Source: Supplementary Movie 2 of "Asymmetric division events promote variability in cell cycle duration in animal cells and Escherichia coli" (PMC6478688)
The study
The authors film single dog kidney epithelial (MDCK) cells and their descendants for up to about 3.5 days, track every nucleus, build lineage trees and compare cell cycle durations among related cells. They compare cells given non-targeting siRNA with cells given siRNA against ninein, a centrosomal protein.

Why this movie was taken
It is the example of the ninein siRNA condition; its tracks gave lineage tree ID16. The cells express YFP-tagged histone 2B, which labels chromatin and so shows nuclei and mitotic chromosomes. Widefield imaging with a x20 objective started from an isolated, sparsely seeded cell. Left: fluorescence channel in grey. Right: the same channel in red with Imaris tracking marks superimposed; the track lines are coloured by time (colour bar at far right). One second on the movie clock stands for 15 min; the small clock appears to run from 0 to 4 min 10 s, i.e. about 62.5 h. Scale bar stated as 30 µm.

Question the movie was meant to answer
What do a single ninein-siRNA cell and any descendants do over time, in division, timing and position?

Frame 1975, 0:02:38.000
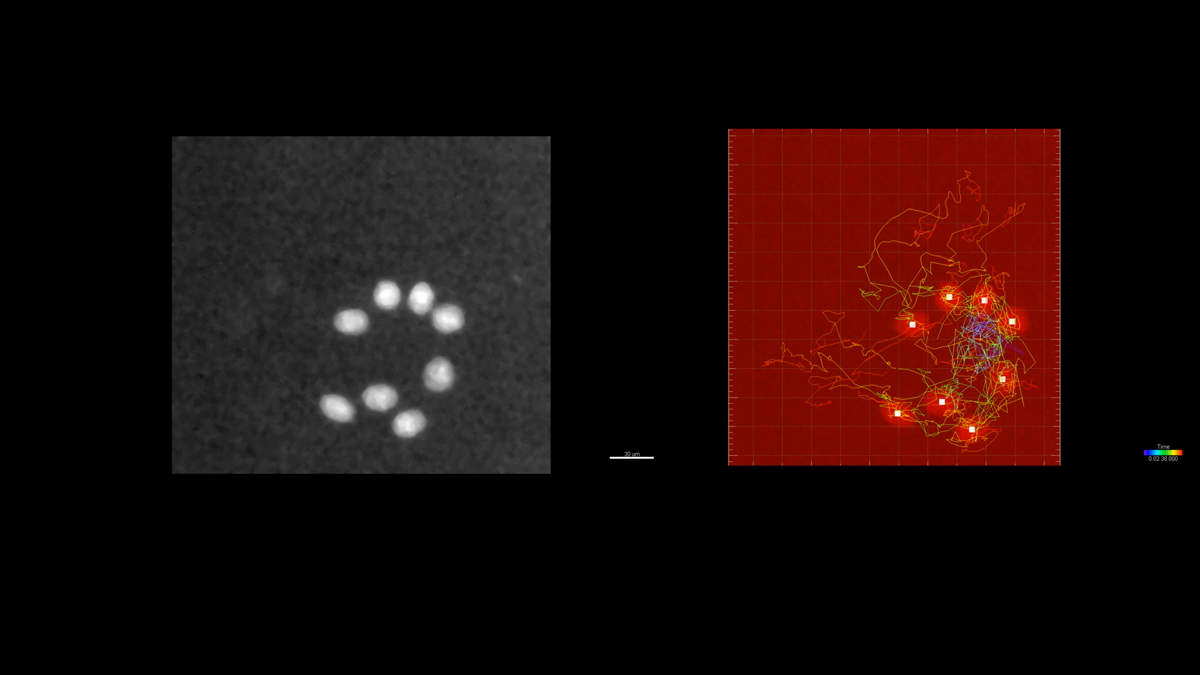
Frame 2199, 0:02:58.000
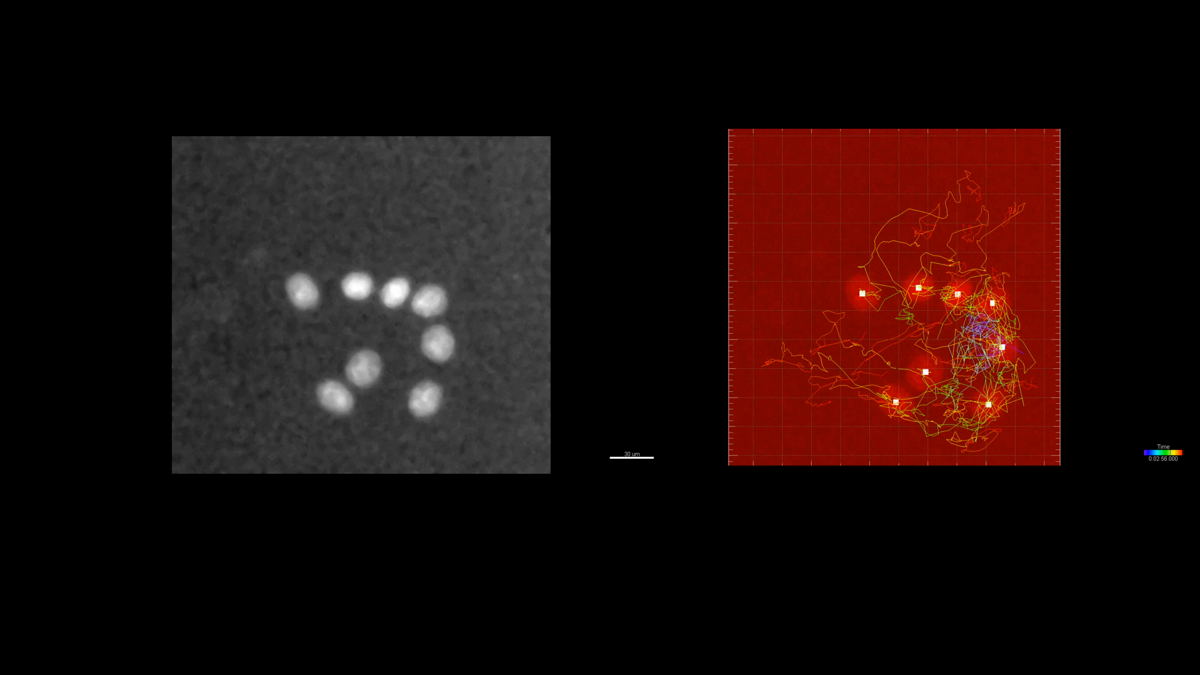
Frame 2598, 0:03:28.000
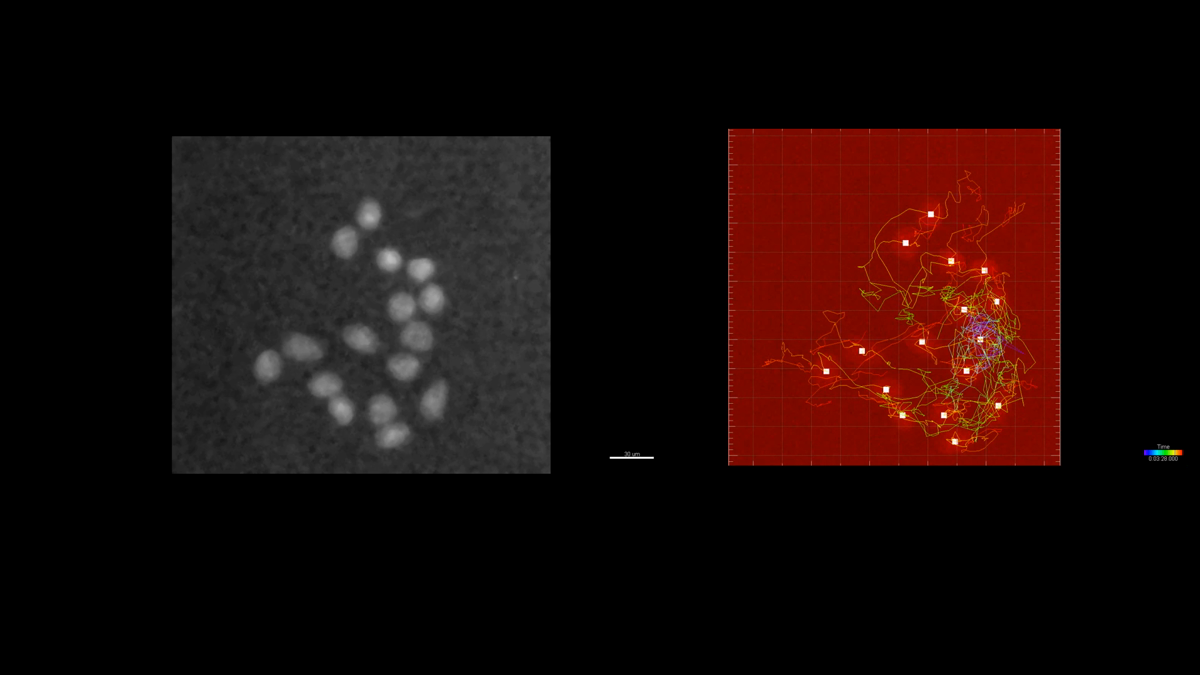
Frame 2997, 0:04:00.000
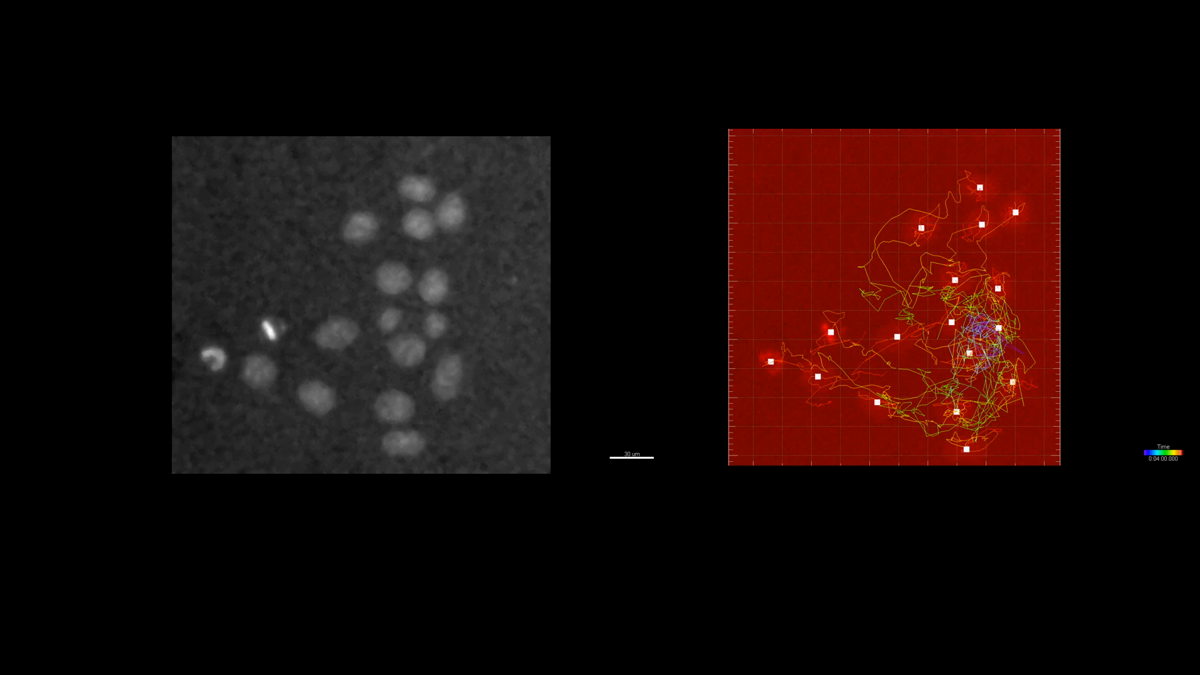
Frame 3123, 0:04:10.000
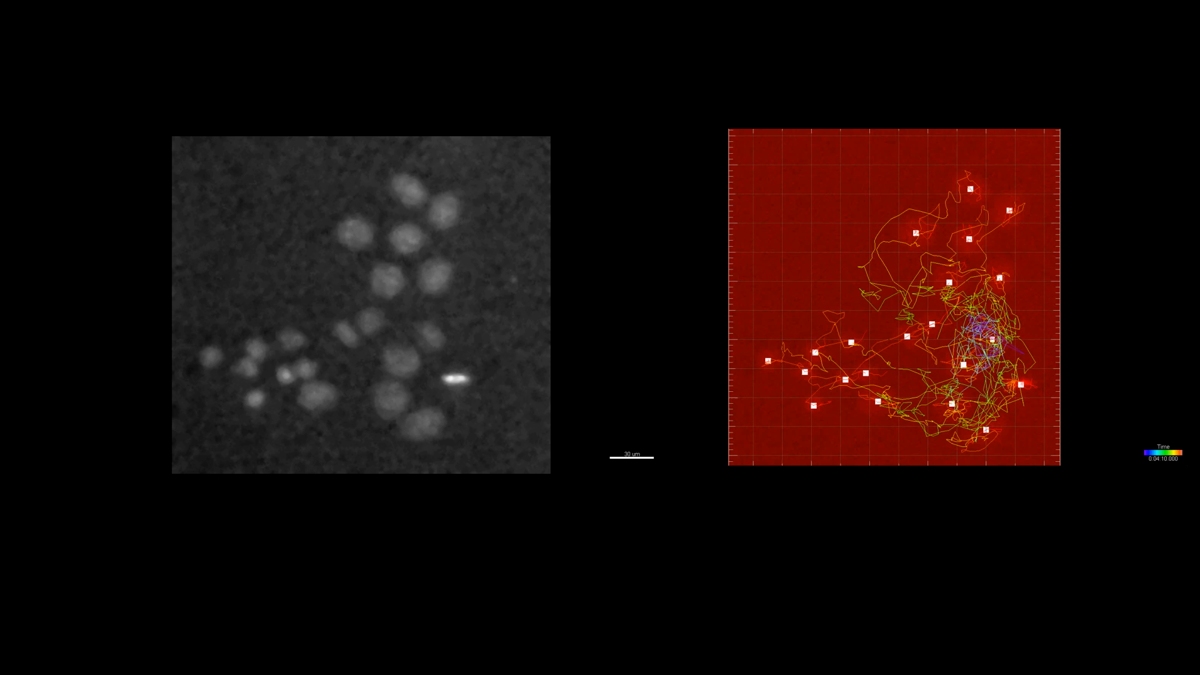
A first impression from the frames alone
Both strongly asynchronous sister pairs fall one after the other on a single branch. Seen, with kinship from tracking in the notes: in round four, three of four sister pairs divided within 15 min of each other, but the fourth cell from the tip divided by 45.5 h and its sister only by 48.5 h. The early member's own daughters then split apart again: one divided by 59 h (cycle about 13.5 h), the other was still in metaphase at 62.5 h (at least 17 h). The two discordances I can judge are therefore mother and daughter events on one branch, while other judged pairs agree within 45 min. Inference: a fast/slow asymmetry may be passed down one branch, for example through unequal regulators, unequal size or centrosome age. Chance is plausible, since many fifth-round pairs had not divided by the end. In this ninein siRNA condition such asymmetry bears on the study's question, but residual ninein is unmeasured.

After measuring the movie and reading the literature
Two mistimed sister pairs on one branch: coincidence
In one small family of dog kidney cells, a sister pair that divided three hours apart was followed by a second mismatched pair among the daughters of the earlier divider, but measured against cousins the odd cell was slow the first time and fast the second, so an inherited fast or slow trait is not supported and chance is enough to explain it.

The test that would settle this, whether mismatched sister pairs cluster along branches in all the paper's trees, could not be run: I found no individual-tree data. What follows concerns 1 tree.

Seen: of 7 sister pairs that can be judged in rounds four and five, 2 are discordant and both lie on one branch. In round four 3 of 4 pairs agree within 15 minutes, while B2 divided at 45.5 h and its sister B1 at 48.5 h. B2's daughter B2a divided at 59.0 h; B2b was still in metaphase at 62.5 h. My durations match the paper's box plot for this lineage in median and minimum. Kinship is by eye; forward automatic tracking of B2b failed and backward tracking plus Imaris markers supports it.

A passed-down fast/slow asymmetry is not supported. Against cousins, B1 was slow and B2 ordinary; then B2a was fast, the shortest of 16 round-five cells (15 of 15 others longer), and B2b ordinary so far. By the paper's outlier rule B2 is not an outlier. This flip depends on the yardstick: against the tree-wide median, B1 and B2b are both slow, though so are all four of B2b's cousins. Either way B2, the link between the events, has no unusual timing.

Chance suffices but is not proven. The discordant round-five pair falls on B2 with probability 1/3 among judged pairs; the shortest of 16 cells is a B2 daughter with probability 1/8. Pairs differing by over 25% are 19% and 11% of fourth- and fifth-generation pairs in the ninein data, and B1/B2 is just below that line. In the control movie the single pair judged was also about 3 h apart.

The source paper reports no significant propagation in 41 ninein trees. Its null is close: two of nine division types have p near 0.03, and two or more arise by chance about 6% of the time. My comparison of its counts, 5/14 against 33/134, gives odds ratio 1.7 and p = 0.35: inconclusive. These lowered my confidence in coincidence to 80%.

The reader's 'unmeasured' ninein is wrong for the population: 80.7% of cells lacked centrosomal ninein at 24 h, 5.1% at 100 h, with mRNA still about 0.75 of control at 48 h. For this clone it is unknown.

Untested: cause, centrosome age, cell size, and whether B2b's dumbbell nucleus mattered. What is left as new is one described branch in one tree, of a kind the paper already quantifies.

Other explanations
Inherited tendency to divide unequally (regulators or centrosome age): about 12%. For: 2 successive events on 1 branch; the near-significant L row and odds ratio 1.7 in pooled data. Against: B2 is not an outlier; chance of 1/8 to 1/3; pooled result not significant. Mechanism entirely untested.
Position or squeezing: about 5%. For: B2b was marginal, with an elongated, dumbbell-like nucleus from about 46.75 to about 50 h; B2a was interior. Against: B2b is no slower than its 4 cousins by the time reached; the paper finds no link of outliers with periphery or motility. 1 cell only.
Unequal chromatin or nuclear size at B2's division: about 2%. Against: integrated signal at t184-t186 is 54-55k versus 48-52k and areas match at t232 (1176 versus 1124 px). The small excess in B2a is within segmentation error as I judge it, not tested. Cell volume unseen.
Tracking error or frame artefact: about 1%. Frames de-duplicated, mitoses plain; but B2b's identity at 46-48 h rests on eye plus markers.

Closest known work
Nearest: PMC6478688 (source, opened). Same: cells, ninein siRNA, tree ID16 pooled with 40 others, and the question whether cycle-duration outliers pass from parent to daughters. Left as new: only the description of 2 successive discordant pairs on 1 branch of ID16, and that B2 between them is not an outlier.
PMC7018508 (eLife 2020, opened by keyword passages): cycle correlations in lineage trees of neuroblastoma and mouse ES cells explained by inherited size and cycle speed; warns of censoring bias. Differs: other cells, correlations rather than repeated discordance.
Abstracts only, not opened: PMC12271079 (modelling of inherited transcription rates); PMC4501849 (genes for sister division asynchrony in C. elegans); PMC5364389 (DNA damage and p21 passed from mother to daughters).

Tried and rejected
Automatic segmentation and linking of the whole tree: counts wrong in crowded or saturated frames; used only for B2a and, run backwards, B2b. First time index had seven extra entries and was rebuilt (a check replaced by). Alternative round-three kinship through the saturated clump at 21.75-23.75 h: preferred reading gives sister gaps of 0.5 and 1.0 h, swapped 1.75-2.25 h, which would make round three moderately discordant too and weaken the pattern; B1 stays the L-cell either way. Swapping B2b with a C2 daughter at 46-48 h: rejected in zoomed frames. Control kinship beyond round two: abandoned, nuclei overlap. Fisher comparison on the paper's pooled table: no effect shown, low power.

